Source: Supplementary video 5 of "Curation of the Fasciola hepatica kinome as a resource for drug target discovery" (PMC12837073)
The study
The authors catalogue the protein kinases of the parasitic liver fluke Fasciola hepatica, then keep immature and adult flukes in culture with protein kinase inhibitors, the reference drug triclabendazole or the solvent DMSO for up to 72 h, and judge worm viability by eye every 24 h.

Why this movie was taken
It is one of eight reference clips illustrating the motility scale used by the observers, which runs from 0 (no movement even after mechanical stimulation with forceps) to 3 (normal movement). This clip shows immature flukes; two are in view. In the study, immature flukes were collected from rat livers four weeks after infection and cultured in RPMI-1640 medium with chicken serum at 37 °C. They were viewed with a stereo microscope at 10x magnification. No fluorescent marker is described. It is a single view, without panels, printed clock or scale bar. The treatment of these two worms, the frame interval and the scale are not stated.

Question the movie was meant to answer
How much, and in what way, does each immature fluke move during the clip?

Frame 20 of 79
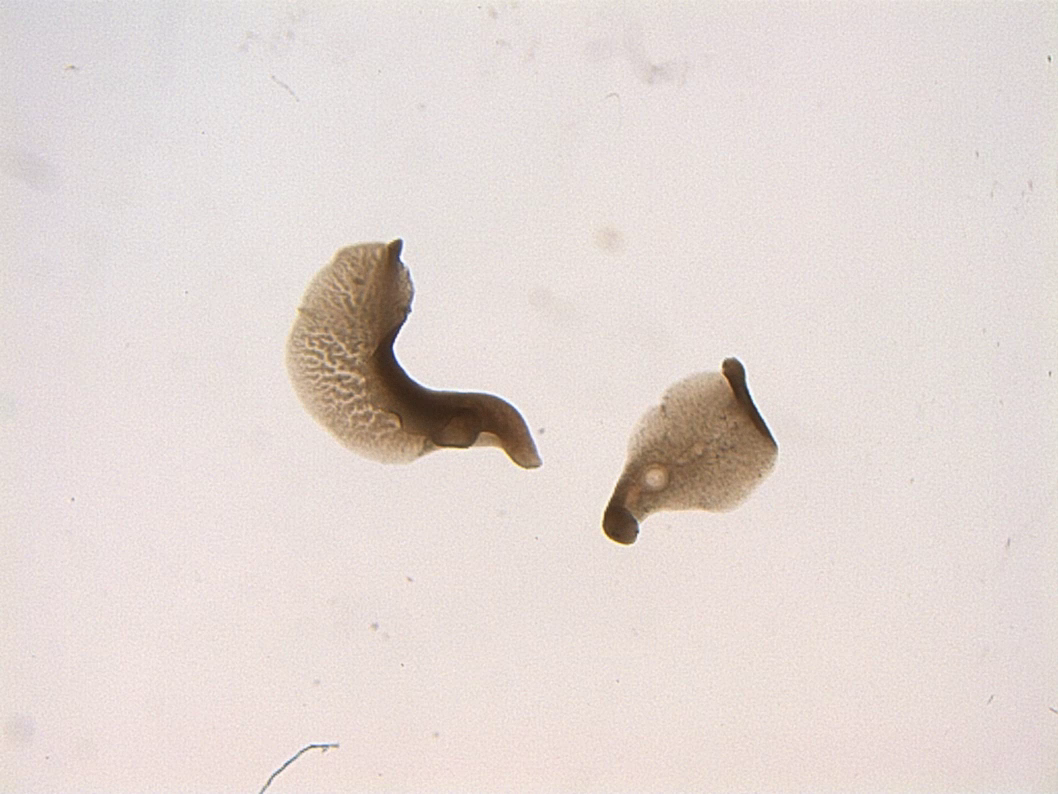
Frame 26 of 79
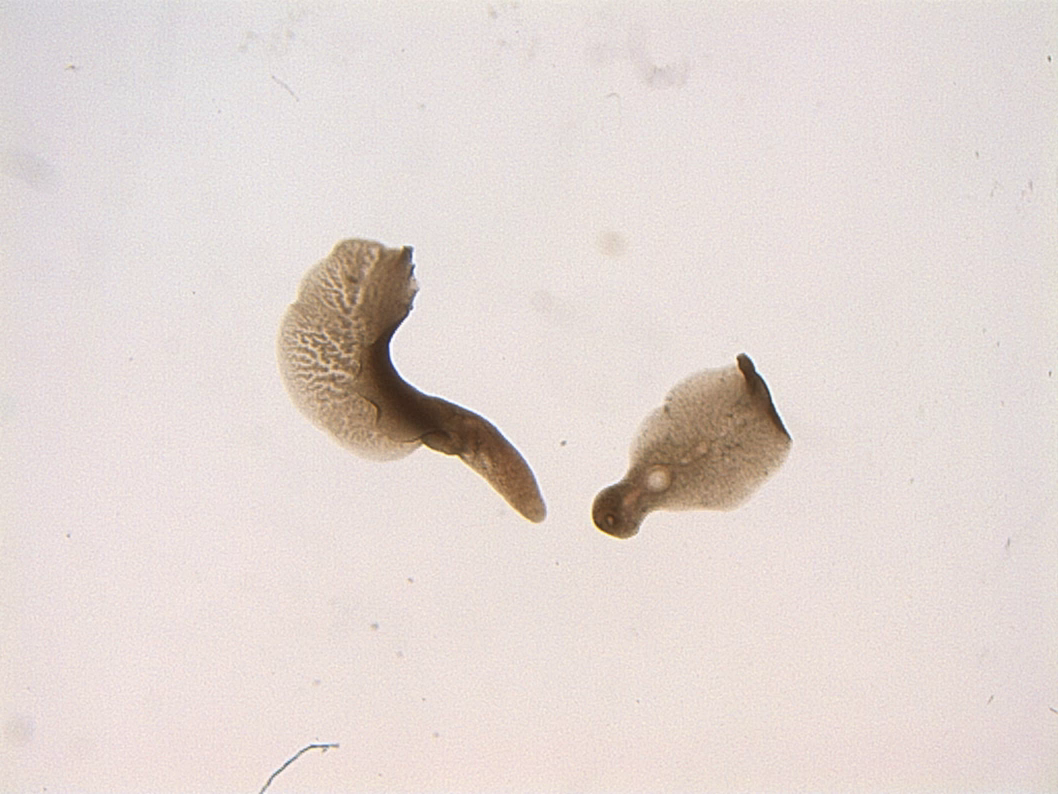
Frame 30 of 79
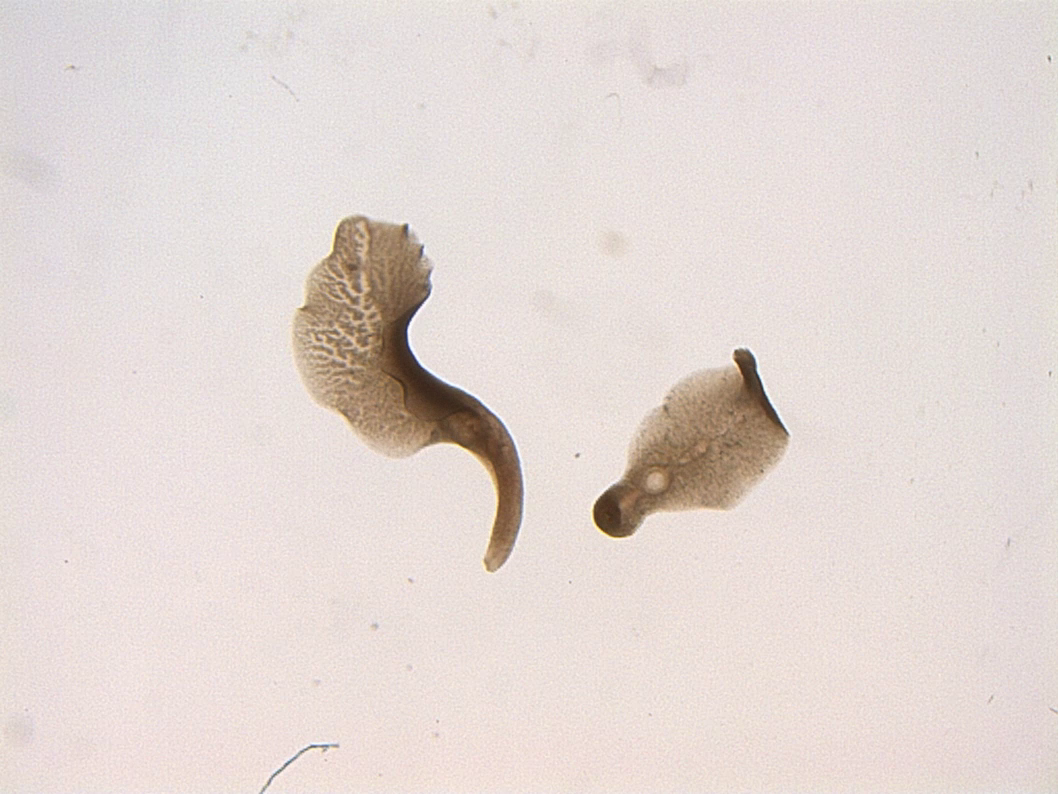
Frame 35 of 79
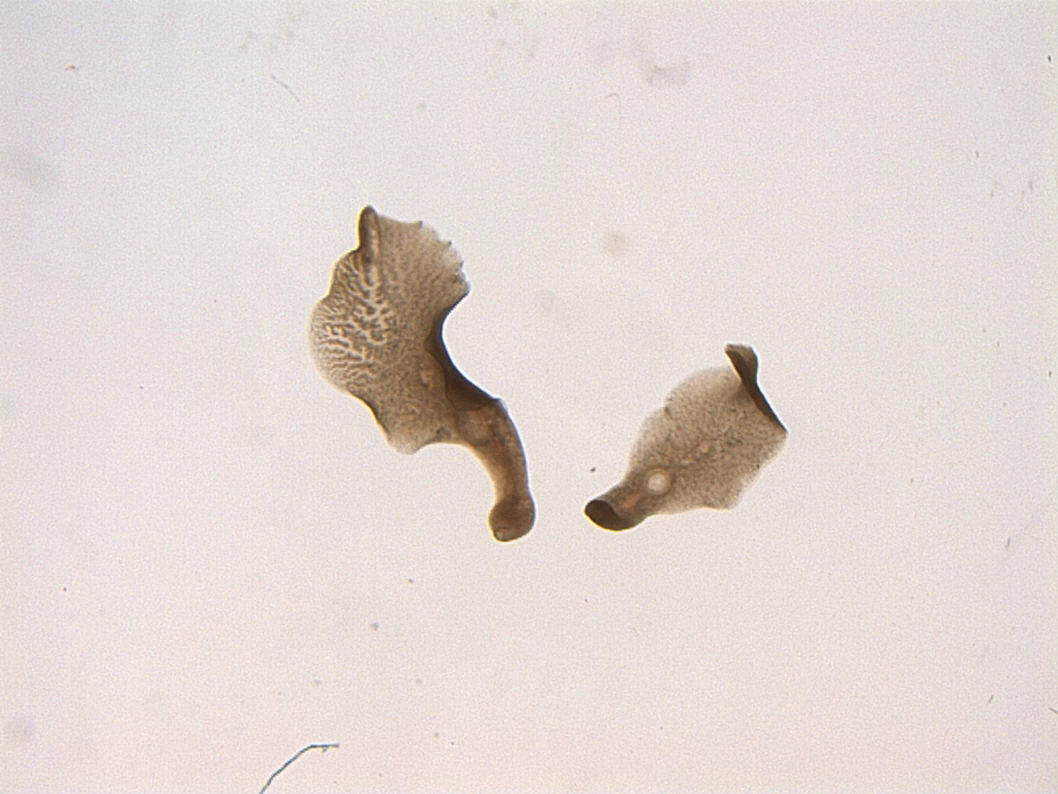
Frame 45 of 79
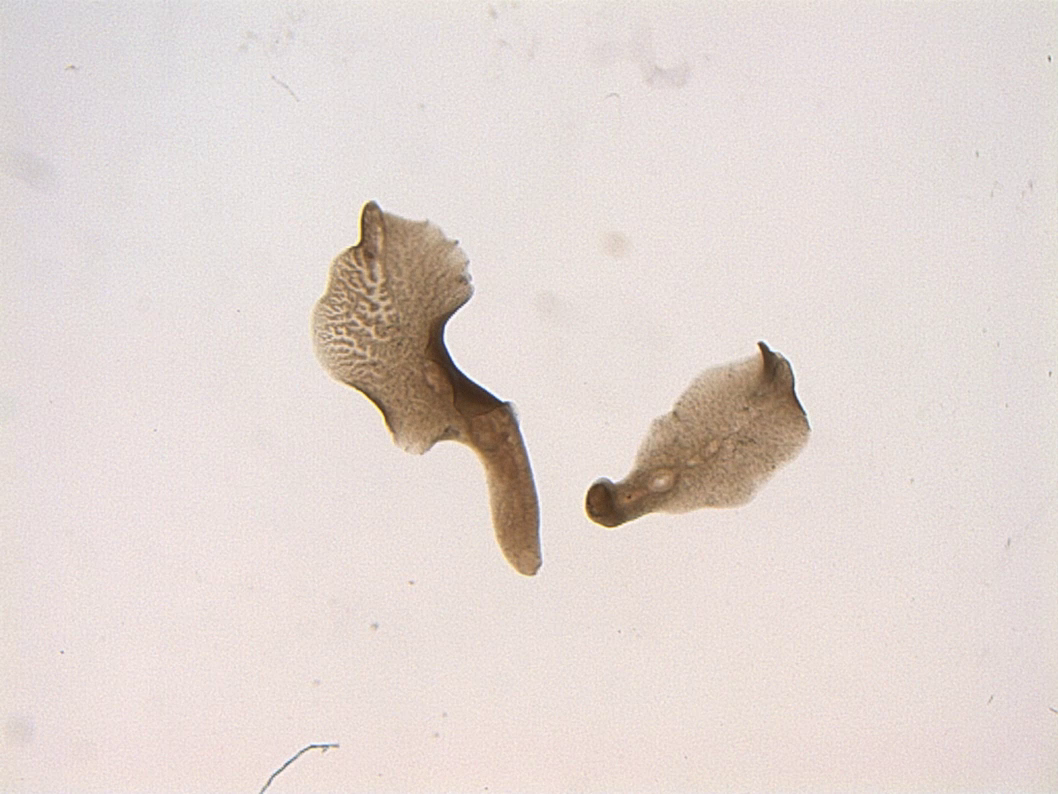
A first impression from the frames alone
Thrust, terminal swelling and hindbody rolling follow one another like a burrowing stroke performed in open fluid. In the frames, the larger fluke thrusts out a slender forebody (20-32, again 41-50). It then swells the front into a dense terminal knob (34-36 briefly, 52-63 strongly). While the front is still club-shaped, it rolls the broad hindbody into a narrow strip (67-72) and finally spreads it again. The notes treat these as separate bends and folds. Established knowledge: soft burrowing animals commonly alternate penetration, a swollen front anchor and the drawing up of a narrowed rear, and immature flukes of this age live by tunnelling through liver. Inference: the leaf-shaped worm may be running its tunnelling programme without walls to push on. The knob would be the anchor, and the rolled hindbody would be the way a broad leaf fits a tunnel. The full sequence appears only once, so chance ordering is a real alternative.

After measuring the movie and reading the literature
Active flukes thrust, bunch up, then narrow behind
Three active immature liver flukes filmed in open fluid each thrust out the front, bunched it up and then narrowed or folded the rear while shortening, but only 3 of 5 thrusts ran the whole course and the bunched front slid backward rather than holding, so this is best read as ordinary head-to-tail fluke movement and not as shown burrowing.

Whether this is burrowing cannot be tested here: there is no wall, no tissue and one full cycle per worm. The one available test, whether the knob holds its place, came out against an anchor.

The movement itself is real. The larger fluke stretches from 275 to 457 pixels by frame 48, its front is narrowest at frame 30 and thick and dense by frames 58-74, and its hindbody falls to less than half its greatest width at frame 73 before spreading again. The knob is the contracted forebody: the pale lobe beside it becomes the ventral sucker when the worm turns flat. Part of the rear narrowing is a rolled or folded edge.

It is not a single event. The top, score-3 fluke in video 6 thrusts, forms a knob and narrows its rear to a strip; the smaller fluke in the main clip bunches around its sucker and folds its rear. So 3 of 3 active immature flukes show the order. But of their 5 thrusts only 3 ran to rear narrowing; two bunchings led straight to another thrust. An adult gives a looser version once and later folds again without a new thrust. The same measurement finds nothing in a score-2 fluke or in four score-1 and dead immature flukes.

Two measurements weaken a neat wave. In the larger fluke the middle of the body does not narrow in strict head-to-tail order, and the automatic event finder misses some events seen by eye. A stretched worm must also shorten next, which forces part of the order.

While each worm shortens, head and tail approach each other: head 80 pixels back and tail 71 forward, 45 and 66, 51 and 52. Faint spots drift by about 20 pixels, and correcting for them would enlarge the larger fluke's slip. This says nothing about grip in liver.

The simplest account is normal fluke locomotion. Normal motility of juvenile F. hepatica was already defined as waves of circular muscle contraction from anterior to posterior (PMC4730779); migrating stages are said to probe (PMC5021332) and to advance by alternate hold of the two suckers (PMC11938319). The likeness to dual-anchor burrowing (PMC9923007) is only a likeness. The source paper's text, Fig. 5 and Supplementary data 2 give scores alone.

What is left as new is small: in three four-week flukes the front bunched at the sucker before the broad rear narrowed. Older behaviour papers that could not be opened may describe it. Many cycles at a known frame rate, in fluid and in gel, would settle order and grip.

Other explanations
(1) Burrowing programme running without walls, knob as a would-be anchor: about 20%, untested. For: order resembles the dual-anchor cycle (PMC9923007); tissue-dwelling stage. Against: knob slips in 3 of 3, a looser version occurs in the adult, 2 of 5 strokes abort. It could also be the purpose of the best explanation. (2) Independent bends and folds in chance or mechanically forced order: about 25%. For: 2 of 5 aborted, one full cycle per worm, adult folds again without a new thrust. Against: 3 of 3 rear narrowings in immature flukes follow a bunched front; no such order is required for an edge to roll. (3) Righting or response to handling or light: about 10% (overlaps with others); treatment and handling unknown, the ventral face turns into view at f72. (4) Viewing angle making the knob look swollen: under 10% as full cause; video 6 shows a knob with the worm flat and the sucker in view. (5) Splice or repeated frame: excluded, only f66/67.

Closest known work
Nearest: PMC4730779 (opened, passages), newly excysted juvenile F. hepatica, normal motility defined as waves of circular muscle contraction travelling from anterior to posterior. Same: species, head-to-tail direction. Differs: younger, smaller worms; no knob at the ventral sucker or rolling of a broad hindbody in the passages read. Left as new: only that addition, in 3 four-week flukes. PMC5021332 (opened, passages): probing of migrating juveniles, wave-like movement of adults, considerable length changes; no sequence in the passages read, its videos not viewed. PMC11938319 (opened, passages): movement through tissue by alternate hold of oral and ventral sucker with muscular thrust; the anchors are suckers. It cites Bennett 1975 and Sukhdeo and Mettrick 1986, not available here, which may already describe the stroke. PMC9923007 (opened, passages): dual-anchor burrowing and retrograde peristalsis; no fluke found. PMC4571110 (opened, passages): forebody musculature of trematodes, leech-like crawling; no such kinematics in the passages read.

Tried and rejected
Knob as anchor in open fluid: head slips in 3 of 3. Fixed stroke: 2 of 5 bunchings abort. Smooth rearward wave in the larger fluke: middle bins not ordered. Immature-only: weakened by the adult. Full sequence only once, as the first reader wrote: it recurs in video 6. Knob as a separate inflated tip: it contains the ventral sucker. Zero drift from phase correlation: not reliable; template tracking shows fixed and drifting marks, and many templates in a check matched plain background and were ignored. Splice: only f66/67.

